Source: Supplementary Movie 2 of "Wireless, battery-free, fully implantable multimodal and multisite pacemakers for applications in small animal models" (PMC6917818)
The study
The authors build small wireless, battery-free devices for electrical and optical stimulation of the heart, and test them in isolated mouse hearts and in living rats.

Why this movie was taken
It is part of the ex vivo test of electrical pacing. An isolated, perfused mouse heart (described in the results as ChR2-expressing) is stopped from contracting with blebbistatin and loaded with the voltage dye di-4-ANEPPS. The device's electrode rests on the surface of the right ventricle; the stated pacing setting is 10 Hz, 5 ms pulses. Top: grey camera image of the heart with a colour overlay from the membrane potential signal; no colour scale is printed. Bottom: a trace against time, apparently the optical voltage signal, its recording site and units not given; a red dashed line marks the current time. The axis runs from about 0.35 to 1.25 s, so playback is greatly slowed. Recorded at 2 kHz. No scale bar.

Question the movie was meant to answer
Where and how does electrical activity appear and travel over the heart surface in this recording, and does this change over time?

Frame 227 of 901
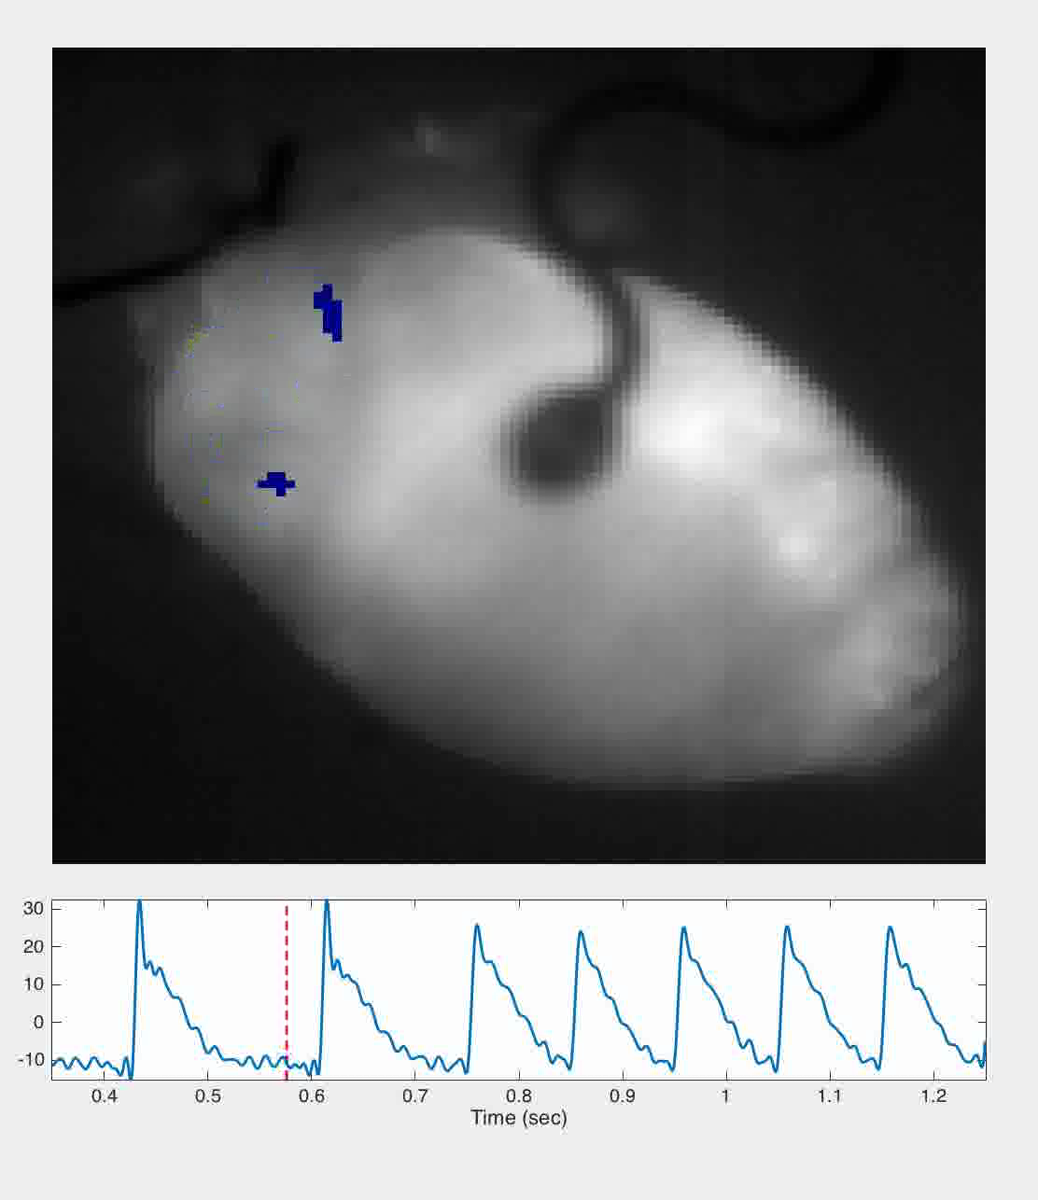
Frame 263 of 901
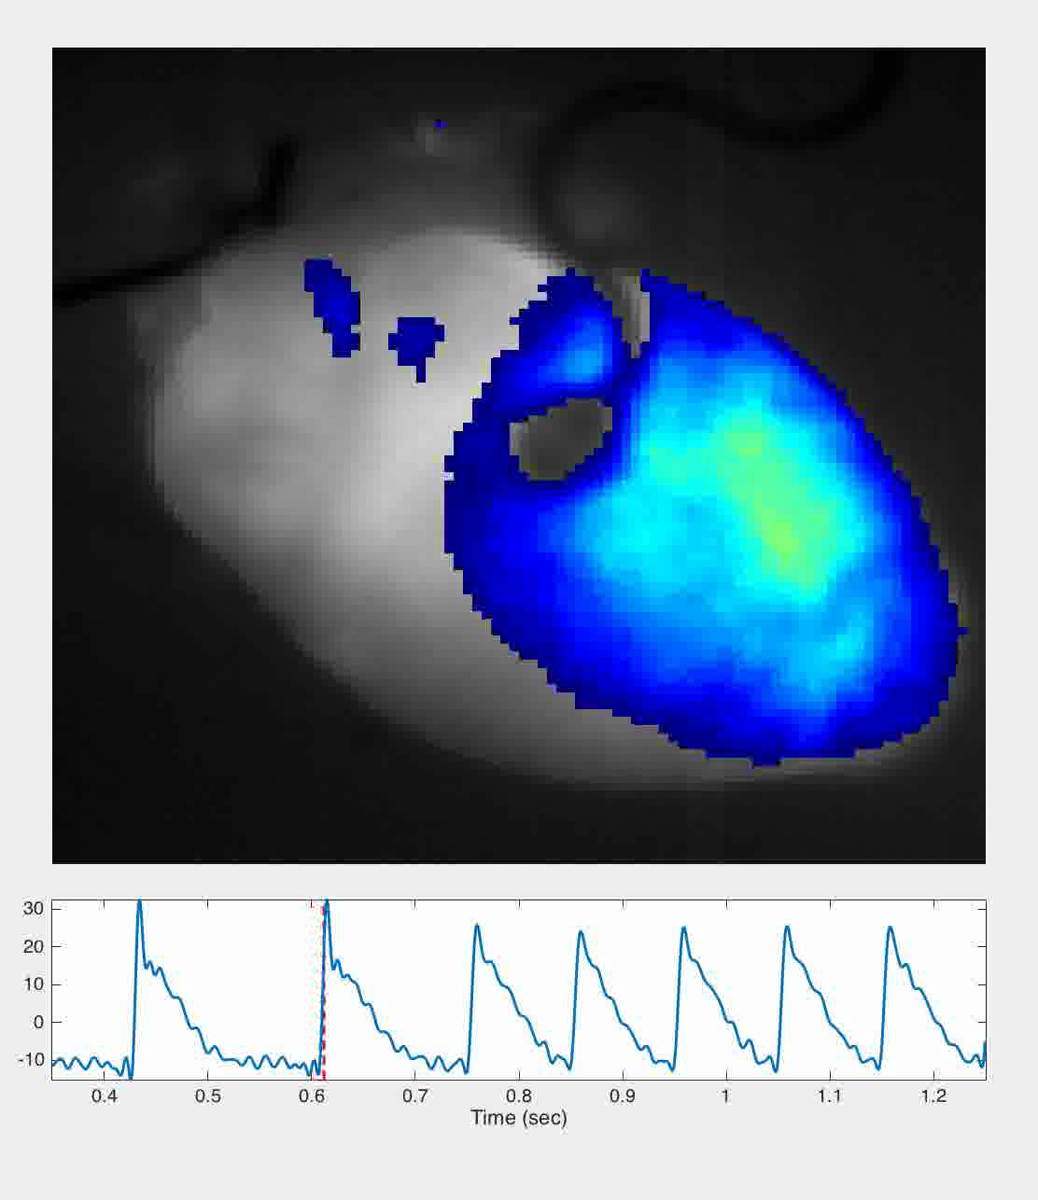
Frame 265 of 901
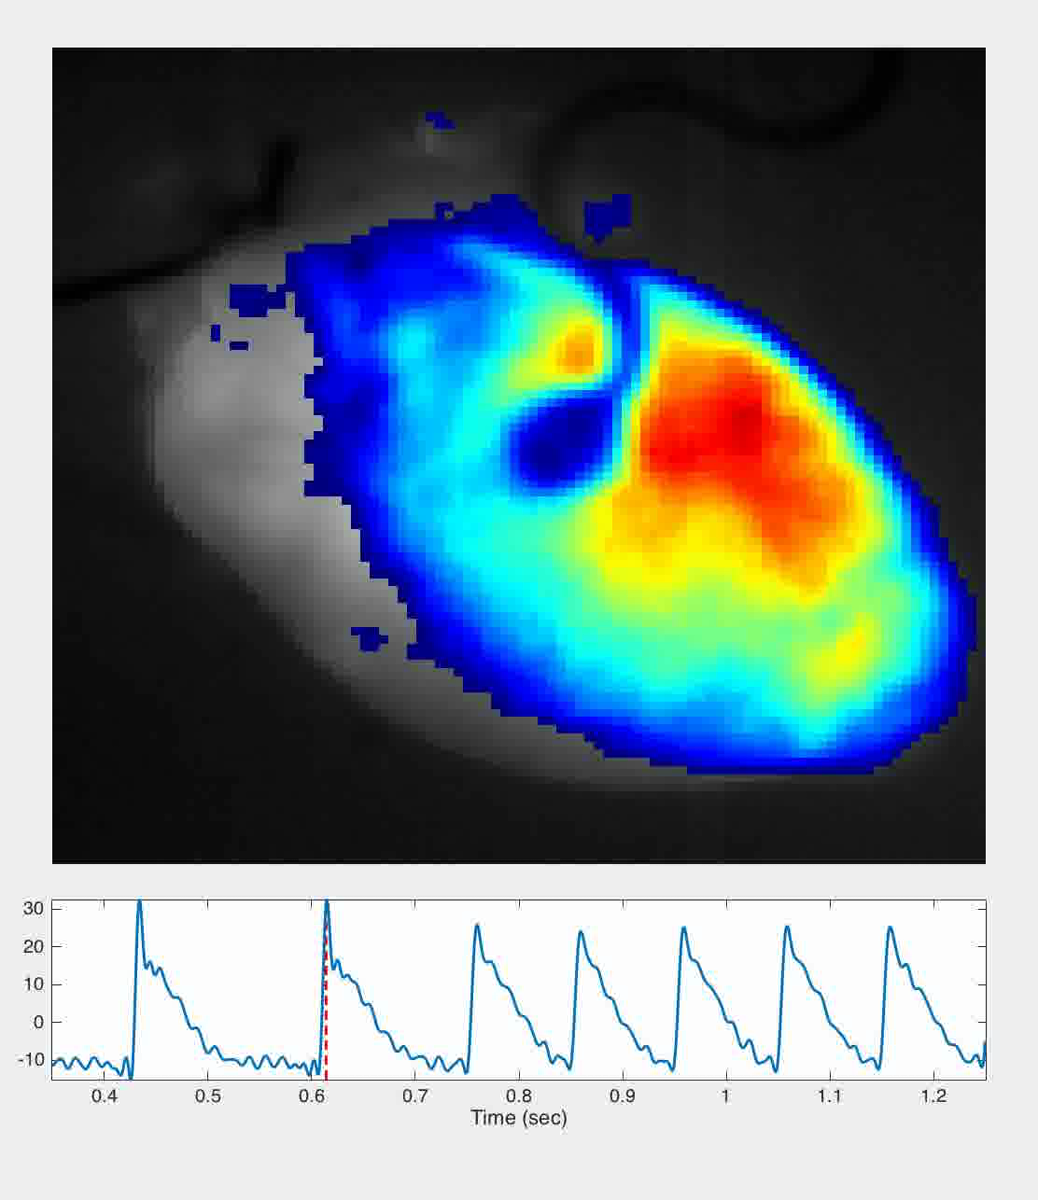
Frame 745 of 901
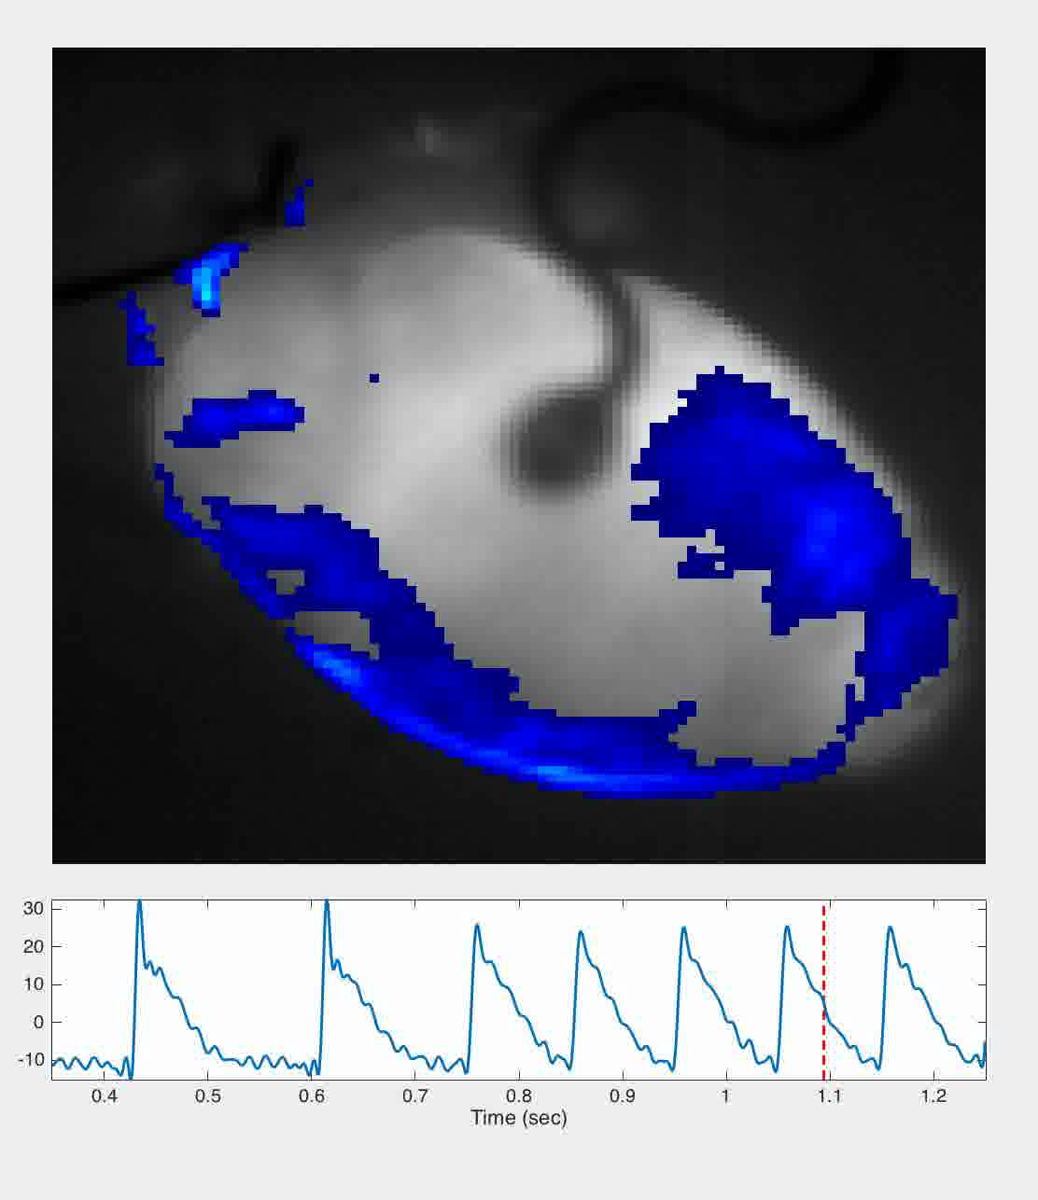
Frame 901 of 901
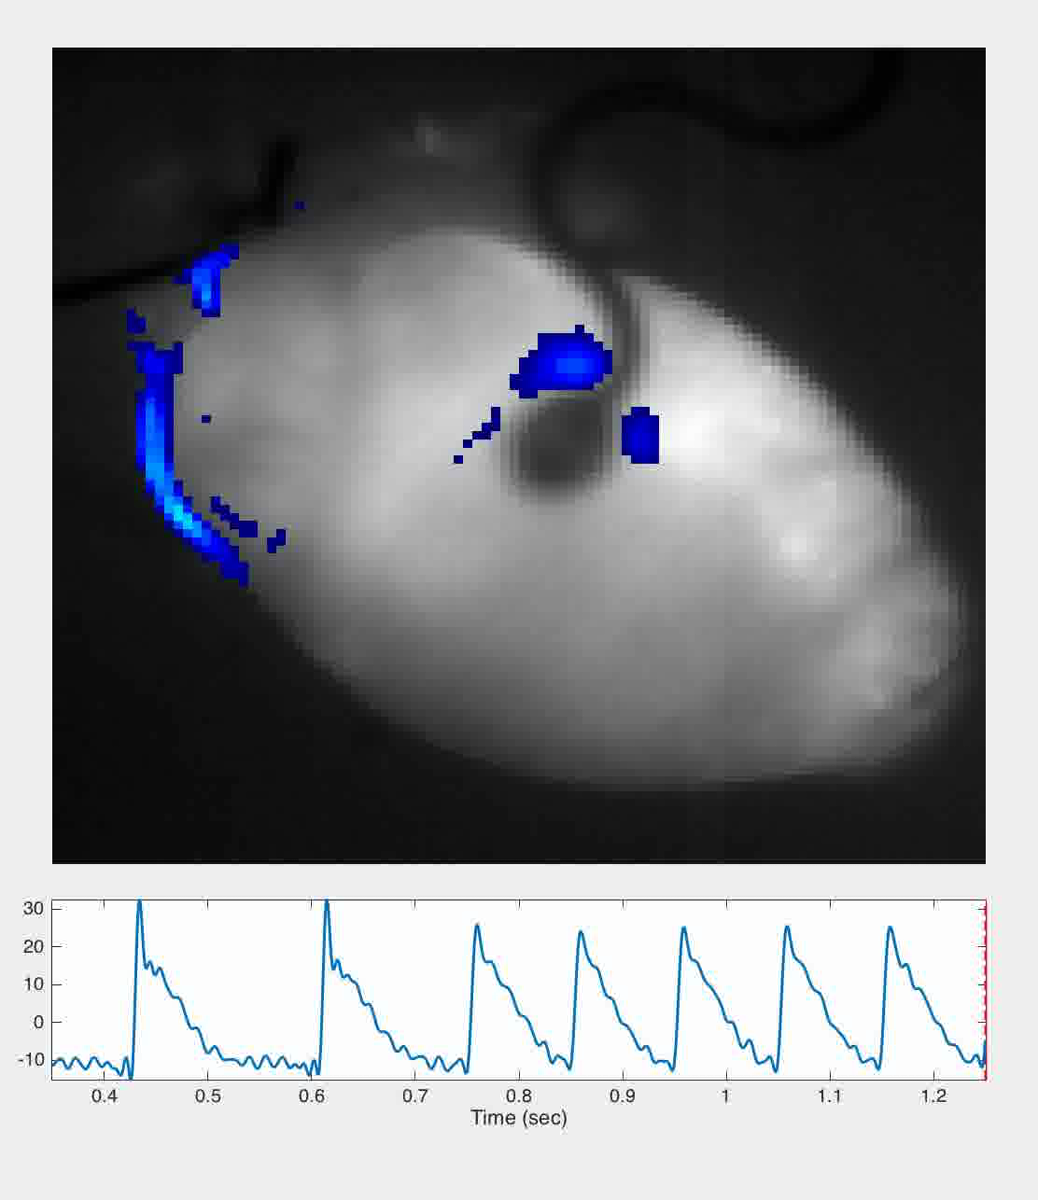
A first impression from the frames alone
One early atrial wave during ventricular pacing, with a changed activation order. Seen (close reading of the frames, notes 10-11): atrial intervals are about 182, 182, 168 and 190 ms. Only the 168 ms wave (about 0.916-0.926 s) reaches the upper atrium last; the other waves start in the upper or outer atrium. Known: a ventricular impulse can travel backward through the AV node, and the leading pacemaker site can shift. Inference: this is either one atrial beat conducted backward from the paced beat at about 0.853 s (a lag of roughly 65 ms) or a pacemaker shift. The following 190 ms interval is longer than the basic cycle, as expected if an early beat reset the sinus node. The case rests on one wave.

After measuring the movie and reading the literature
One early atrial beat during ventricular pacing
In one paced mouse heart, one of five visible atrial beats came 10-14 ms early and lit the visible atrium almost all at once instead of sweeping from top to bottom, possibly because one impulse climbed backward from the ventricle, though this cause is untested.

The cause of this event could not be tested: there is no atrial or His electrogram, no AV block, no raw data and only one wave. What can be checked is whether the wave is real and unusual.

When a ventricle is paced, the impulse can climb the AV node backward and excite the atria. This movie catches one mouse heart passing from sinus rhythm to 10 Hz right-ventricular pacing, with part of an atrium visible at the left. Five atrial waves are present. Timed by pulse midpoints, the upper-left atrium fires at 180.7, 180.7, 170.4 and 190.5 ms intervals. Four of five waves reach the lower part 2-4 ms after the upper-left part. Wave 4 does not: the two fire together (-0.1 ms), and the spread is 1.1 ms instead of 1.9-3.1 ms. Peak times and raised thresholds agree. Wave 5, at a similar delay after a paced beat, has the normal order. The early, reordered wave is therefore confirmed, as near-simultaneous rather than a clear bottom-to-top sweep. At the level of waves the difference is thin (p=0.06, or 0.04 without the poorly seen wave 3).

The interpretation is partly supported. Wave 4 follows the paced beat at frame 504 by 68 ms. The reset argument fails: the short and long intervals equal two basic cycles, so the sinus schedule was kept, as when a late premature beat meets the emerging sinus impulse. One new test bears on the AV node. Had wave 5 conducted normally, it would have led the last paced beat by about 5.1 ms over 910 ventricular pixels; the observed shift was -0.06 ms. The node was blocked or slowed, perhaps because paced beats entered it from below (inference). This does not show that any reached the atrium.

Three findings go against backward conduction. Of two paced beats free to show it, only one was followed by an atrial wave. The ventricle-side margin of the atrium fired last in wave 4, the reverse of a front entering from the visible AV groove. And a single late ectopic atrial beat explains the timing equally well. I put backward conduction at 55% and an ectopic or shifted pacemaker at 37%.

The source does not report it: Fig. 5b and Supplementary Fig. 8 leave the atria uncoloured, and Supplementary Fig. 7 and Fig. 3 add nothing. Backward conduction is well known and measured in isolated rabbit hearts (PMC5968349); pacemaker shifts are known too (PMC7770336). This is a real single event and at most a modest new case of known physiology.

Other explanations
1) Late atrial ectopic or one beat from a shifted/subsidiary pacemaker: about 37%. For: outer/lower start and ventricle-side margin last; explains the absence of a wave after the beat at 604; leading-site shifts with heart rate are documented (PMC7770336, opened). Against: wave 5 kept the original schedule and upper-left start, so a lasting sinus-site shift with reset is disfavoured. A single late ectopic that does not reset the node fits as well as VA conduction does.

2) Display artefact (drift, threshold, ventricular scatter, filtering): about 5%. For: the baseline drifts and biases onset; only decoded overlay colours are available. Against: peaks, midpoints and raised thresholds agree; wave 5 is an internal control.

3) Ordinary sinus irregularity without a site change: about 2%. Against: changed order. The first two intervals differ by under 2 ms, but there are only two.

4) Direct stimulator capture of the atrium: about 1%. Marked stimuli are at about 0.75, 0.85, 0.95 s (Supplementary Fig. 8c); wave 4, at about 0.92 s, lies between them.

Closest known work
Nearest opened: PMC5968349: isolated innervated rabbit hearts; VA conduction measured from right-ventricular pacing spike to right-atrial electrogram during constant pacing, about 144 ms at baseline. Same phenomenon if wave 4 is VA-conducted; differs in species, electrode recording and steady conduction. What would be left as new is only a single-beat optical picture of intermittent backward conduction in a mouse heart with an unreset sinus rhythm.
PMC6917818 (opened): the source recording, ventricles only.
PMC7770336 (opened): optical mapping of beat-to-beat shifts between superior and inferior sinus nodes in rat and human; supports the rival.
PMC11427115 (opened by keyword): chick embryonic AV junction mapping; method relative.
PMC6050393 (opened) and PMC12949162 (opened): rodent pacing and mouse nodal dysfunction; keyword searches found no retrograde result.
Ten title/abstract searches surfaced no mouse optical map of such a beat, which is weak evidence of absence. Backward conduction and compensatory pauses are textbook electrophysiology (established knowledge).

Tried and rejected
Threshold-onset maps alone: biased by drift, replaced by peaks, midpoints and raised thresholds. The 'sinus reset' reading of the 190 ms interval: not supported, since the early and late intervals sum to two basic cycles. Wave 4 conducting forward into the next paced beat: uninformative, it is never predicted to lead by a useful margin. Movies 1 and 4 as replicates: unsuitable. Naming the atrium right or left: not settled by the view.

